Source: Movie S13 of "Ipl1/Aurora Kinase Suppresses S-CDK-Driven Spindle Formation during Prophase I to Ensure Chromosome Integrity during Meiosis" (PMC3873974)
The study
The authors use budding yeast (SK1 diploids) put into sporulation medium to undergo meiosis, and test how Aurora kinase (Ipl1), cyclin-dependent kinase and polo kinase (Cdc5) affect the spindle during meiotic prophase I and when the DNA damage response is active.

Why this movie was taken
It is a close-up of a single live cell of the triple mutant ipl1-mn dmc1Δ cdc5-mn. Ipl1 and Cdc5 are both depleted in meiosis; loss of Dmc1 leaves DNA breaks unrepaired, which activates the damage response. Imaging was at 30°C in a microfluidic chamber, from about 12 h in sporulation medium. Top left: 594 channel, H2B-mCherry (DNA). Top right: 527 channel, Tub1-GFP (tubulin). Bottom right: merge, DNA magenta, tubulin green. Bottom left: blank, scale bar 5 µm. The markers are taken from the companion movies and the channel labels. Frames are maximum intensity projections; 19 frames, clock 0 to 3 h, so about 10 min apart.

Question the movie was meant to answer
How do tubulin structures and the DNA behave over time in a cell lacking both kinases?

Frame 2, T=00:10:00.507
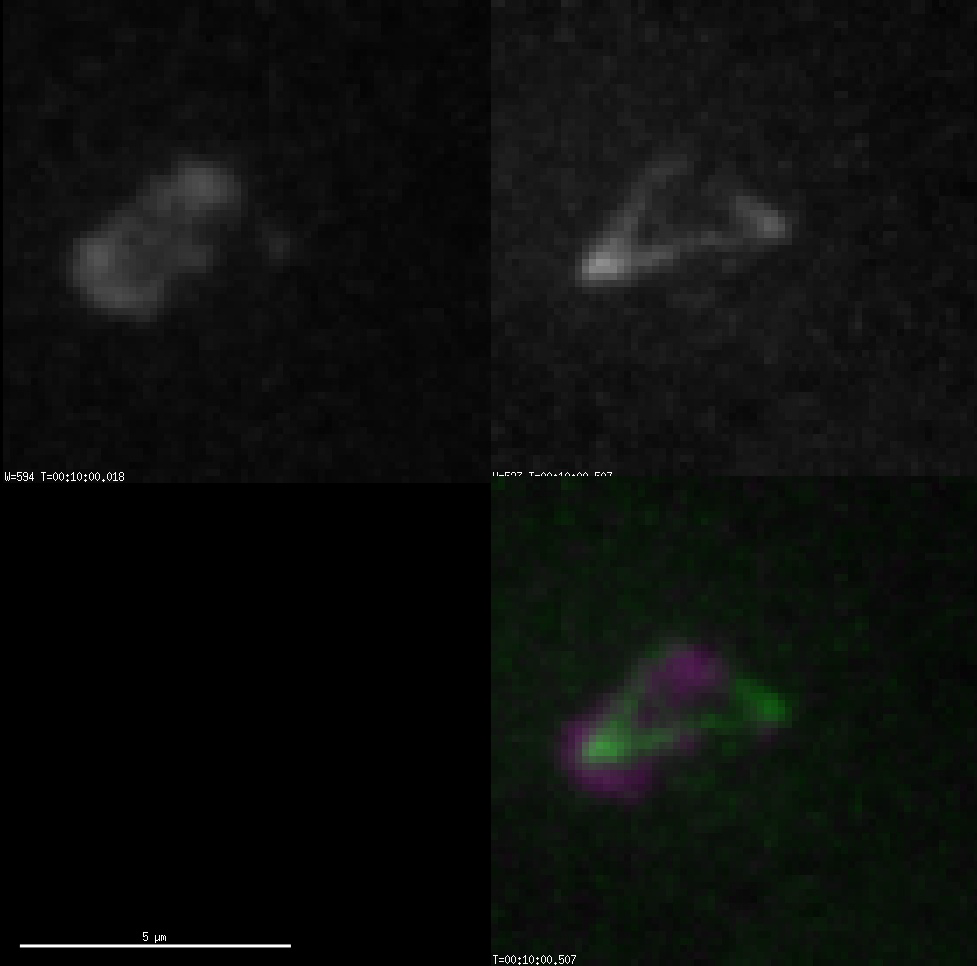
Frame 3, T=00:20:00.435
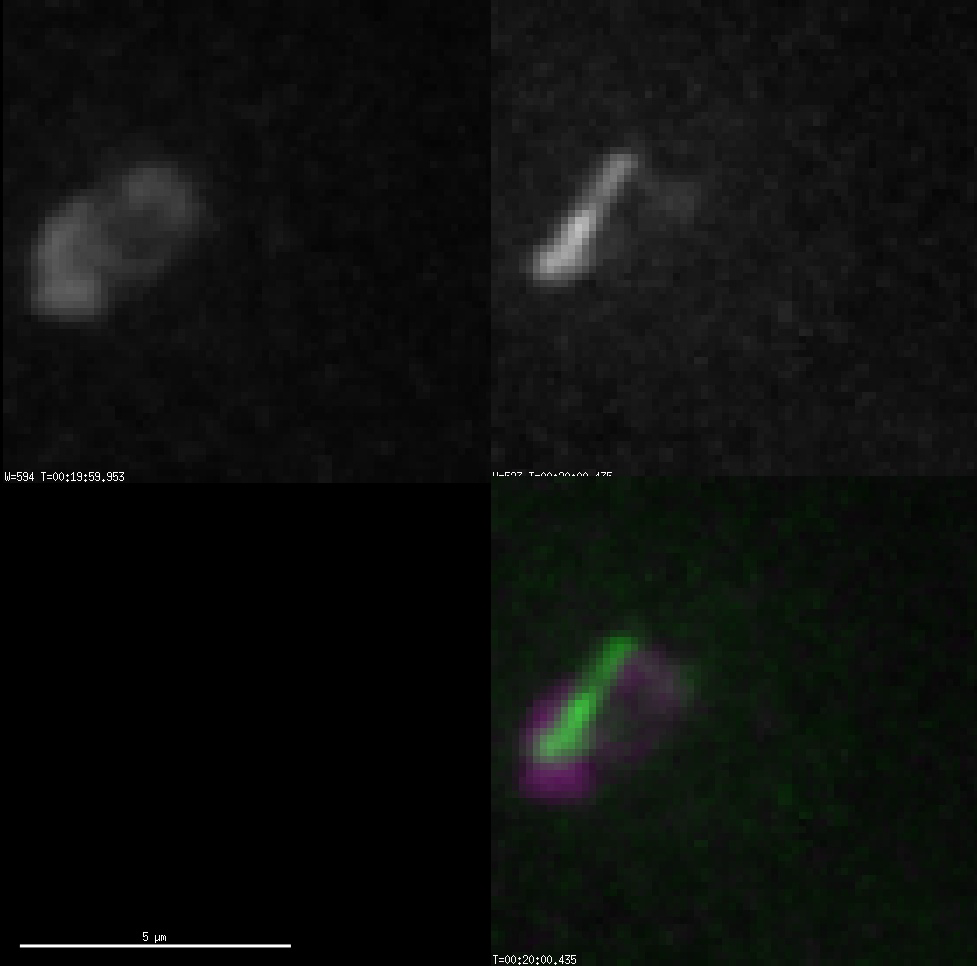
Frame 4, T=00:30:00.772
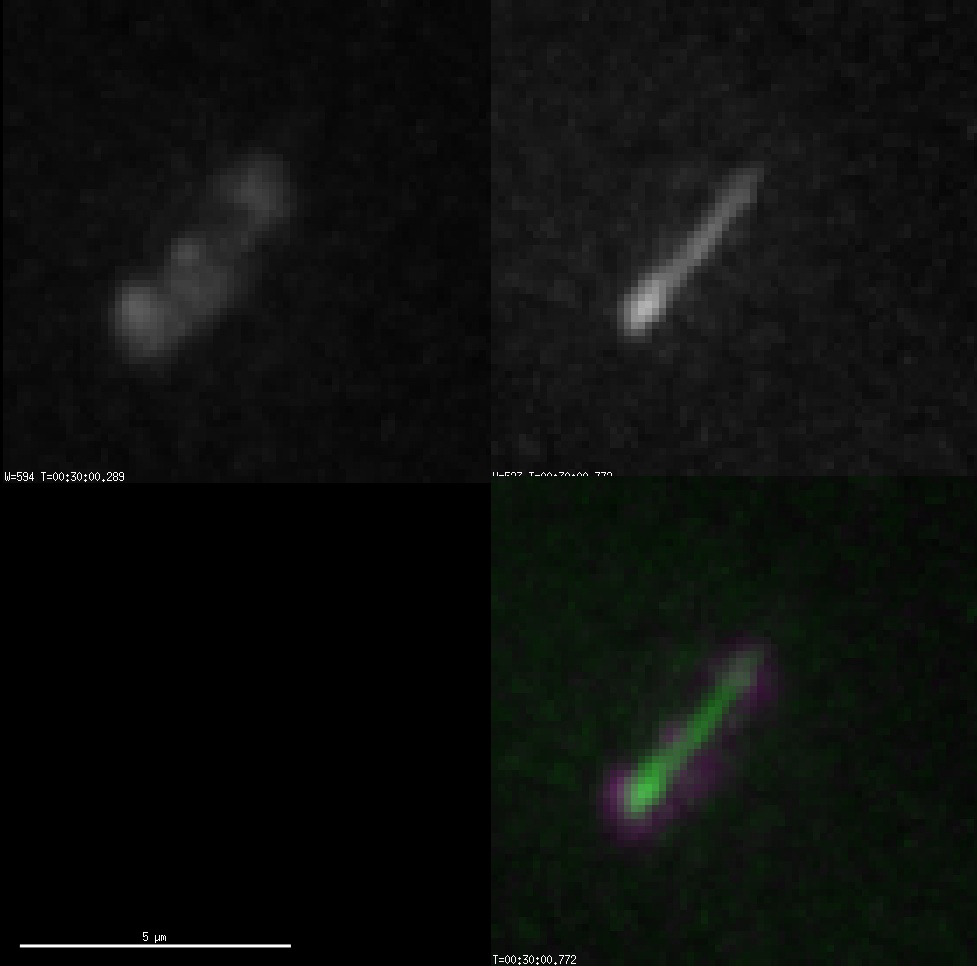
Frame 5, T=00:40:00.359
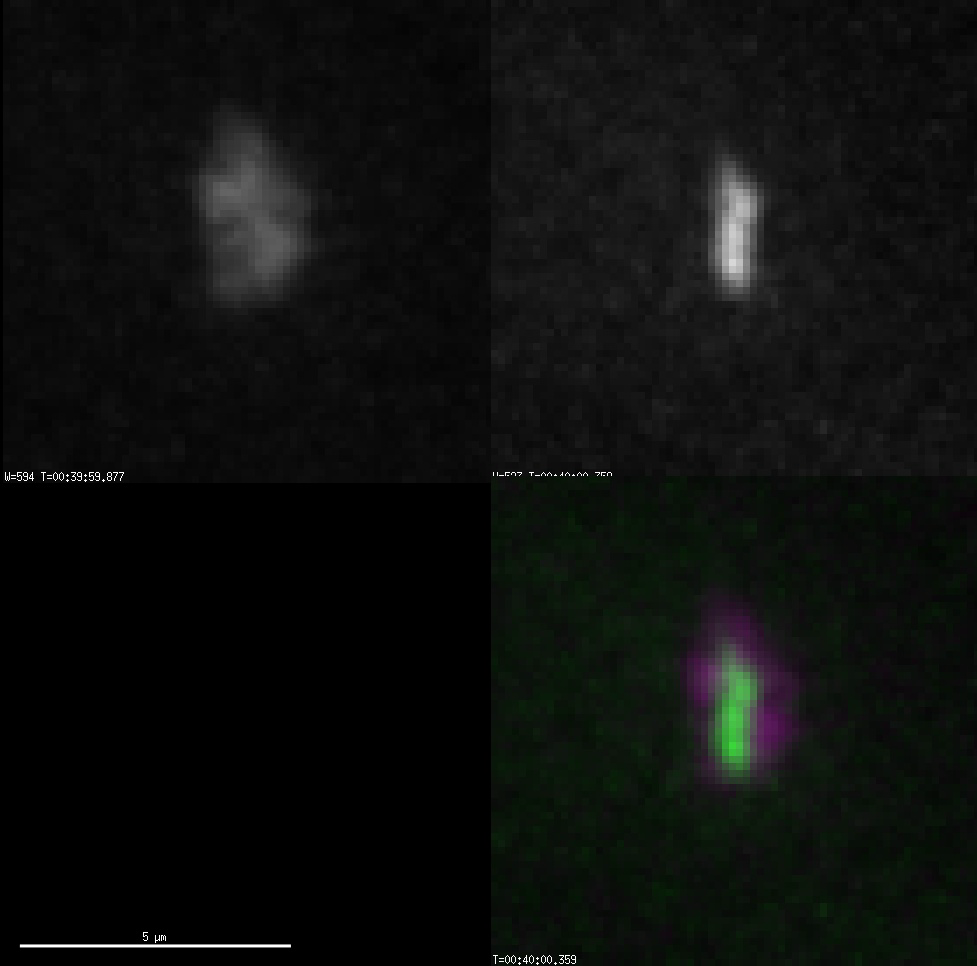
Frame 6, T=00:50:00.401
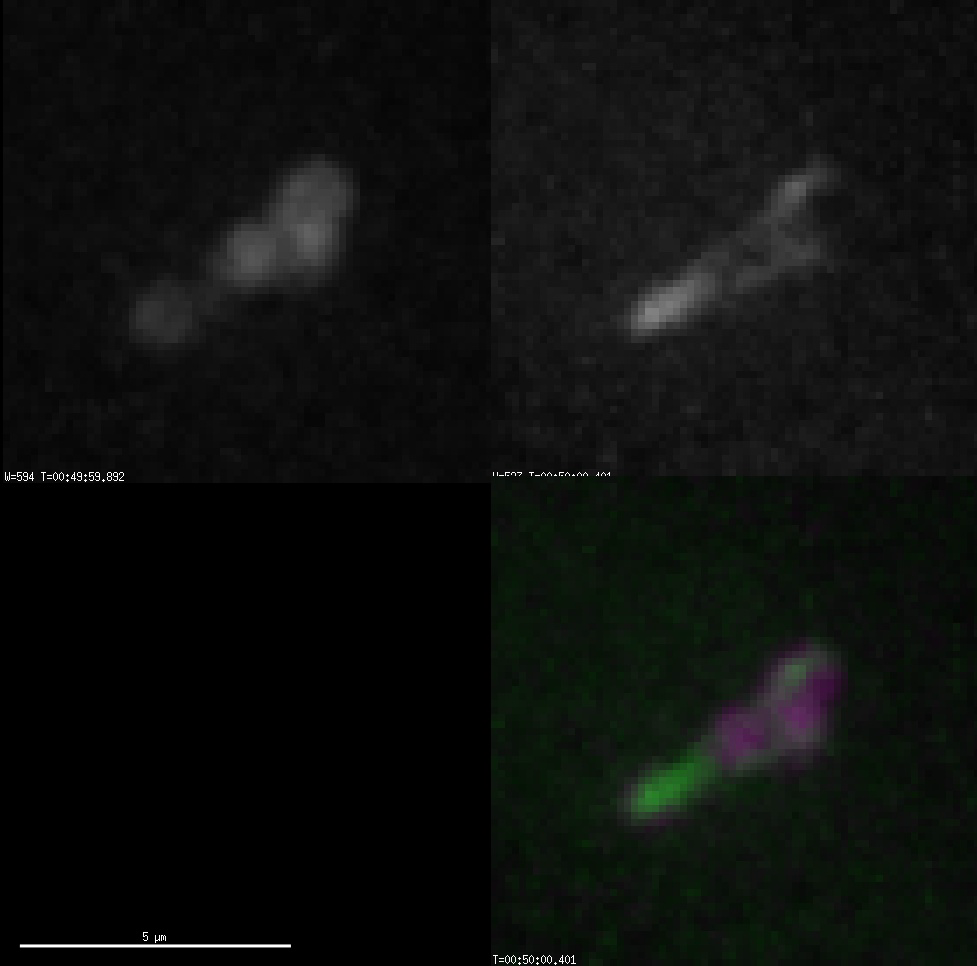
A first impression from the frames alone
The array may be tripolar from early on, with three lasting nodes whose connecting bundles switch on and off. Seen: at 0:10 tubulin outlines a triangle with bright corners at two ends and a fainter arm tip over the chromatin. At 1:00 three ends are joined by two sides (V apex at the largest chromatin mass). At 1:10 three ends are again joined by two sides, but a different pair, with the apex now at the small middle lump. At 0:20-0:40 only one rod is visible. Inference: three or more microtubule-organizing nodes may persist while the bundles between them are lost and remade. The reversals and the moved V would then be partner switching among poles, not one spindle bending. Established: a normal meiosis I spindle has two poles. Extra nodes before any division would suggest early pole reduplication, pole fragmentation or pole-free bundle tips. Node identity cannot be followed through the rod frames, so this is a hypothesis that goes beyond the notes.

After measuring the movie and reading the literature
Three-ended yeast spindle may swap its connections
In one yeast cell lacking two division kinases the spindle shows three ends at several times, and in one ten-minute step (1 of 1 that could be followed) a fibre bundle appears to change partner, but no pole marker was imaged, so it is not known whether the ends are true spindle poles.

What cannot be tested comes first. No pole marker was imaged, the frames are projections ten minutes apart, and nodes cannot be followed through the rod frames. Whether the ends are spindle poles, and what made them, is open.

Within those limits, three ends are seen in this cell at 3 of the 6 times from 0:10 to 1:00. At 0:10 two bundles spread from a bright lower-left corner. The third side is undecided: a hook leaves the right corner, then signal falls to between the 95% and 99% noise limits. A dim blob remains at 0:20; 0:30 and 0:40 show one rod. At 0:50 three ends return. At 1:00 the top node joins lower-left and right. At 1:10 lower-left joins right and the gap to the top is empty. By then there are four ends, which the first reader missed.

The 1:00 to 1:10 change is the only step with support for partner exchange, 1 of 1 that could be followed. Least movement keeps all three nodes in place, and the large and small DNA masses stay with them. Three results weaken it: lower-left to right at 1:00 already exceeds the 95% noise limit, DNA shares do not match for the preceding step, and the shares use my hand-placed nodes. Rod widths and tubulin totals do not show that arms fold into rods. The step happens while DNA is already being pulled apart, so a second-division reading is not excluded.

Two more cells of this genotype, in Movie S12 from the same session, go from rod to V near 1:00. Neither proves exchange. Concave arrays were detected in 8 of 461 objects in S12, 18 of 559 in S7 (Cdc5 not depleted), 0 of 30 in S8 and 0 of 357 in S11, where Ipl1 is present. The detector misses some clear V frames, and S11 has fewer long spindles to score.

The paper captions this movie as multipolar spindles, pictures one in Fig. 5B and plots multiple SPBs/spindles in a related strain (Fig. 8I,J). Tripolarity is thus known. I found no account of the connection change; the text calls these spindles "not dynamic". Shirk 2011 and Kim 2013, the key earlier papers, could not be read.

Verdict: a known multipolar spindle with one possible, unreplicated partner change. Imaging Spc42 with tubulin in 3D at under one minute would decide.

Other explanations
1. Two poles with a splayed or bent spindle, third end a bundle tip or cytoplasmic microtubule (about 25%, mainly 0:10-0:20). For: both 0:10 arms leave one apex, the upper arm fades to its tip, the right node is nearly off the DNA; S8, mostly two-ended, shows a forked end. Against: bright right node with a hook; three ends at 0:50 and 1:00, four at 1:10.
2. Meiosis I then meiosis II spindles in an escaping cell, four SPBs (about 15%, for 0:50 onward). For: DNA is already dividing by 0:50-1:00; four ends, two rods, then disassembly with several DNA lumps; 2 S12 cells do likewise. Against: three ends at 0:10 over one DNA mass. Strains in the list carry Pds1-tdTomato, sharing the red channel; total red does not fall, so anaphase timing cannot be read.
3. One bundle in changing projection (under 5%). A projection cannot empty a joined side (1:10, 4.6-7.0), but overlap can fake a joint at 1:00; untested without z.
4. Bleaching or splicing (under 1%): S12 neighbours stay bright to 3:00; clock steps even.

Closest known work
Nearest opened: PMC3873974 (source): same movie, multipolar spindles named and pictured. Left as possibly new: only the bundle change between 1:00 and 1:10, in one cell.
PMC3166035, Shirk 2011 (tried, not in the open collection): title says Ipl1 is needed for SPB cohesion in meiosis. Contents unread; may already show extra poles. Kim 2013 (source ref. 24) was not found, unread.
PMC5733479 (opened by search terms): review, Ipl1 prevents prophase spindle assembly; passages seen have no bundle exchange.
PMC4207612 (opened by search terms): at least three Spc42 foci from reduplication in mitotic sfi1 mutants; different cause, no meiosis.
PMC2719800, PMC9031645 (abstracts only): multipolar pole coalescence in cancer cells; rearranging meiotic spindles in maize.

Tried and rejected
Template matching to find the S13 cell in S12: position jumped between frames; not located. The two S12 cells are rods at 0:00 while S13 is bent, so they are different cells. Rod width gave no sign of double bundles; tubulin totals were inconclusive. H2B shares failed for 0:50>1:00 and 0:10>0:20. Hand-placed 1:30 nodes in a check were off target and unused. The concavity detector finds S13 frames 2, 6, 7 but misses 1, 8, 9 and several S12 V frames: its zero in S11 is informative only for strongly concave arrays, and S11 has fewer long objects (76) than S12 (276). My first draft placed the exchange before DNA separation; the DNA is already in joined masses by 1:00, so that was withdrawn.

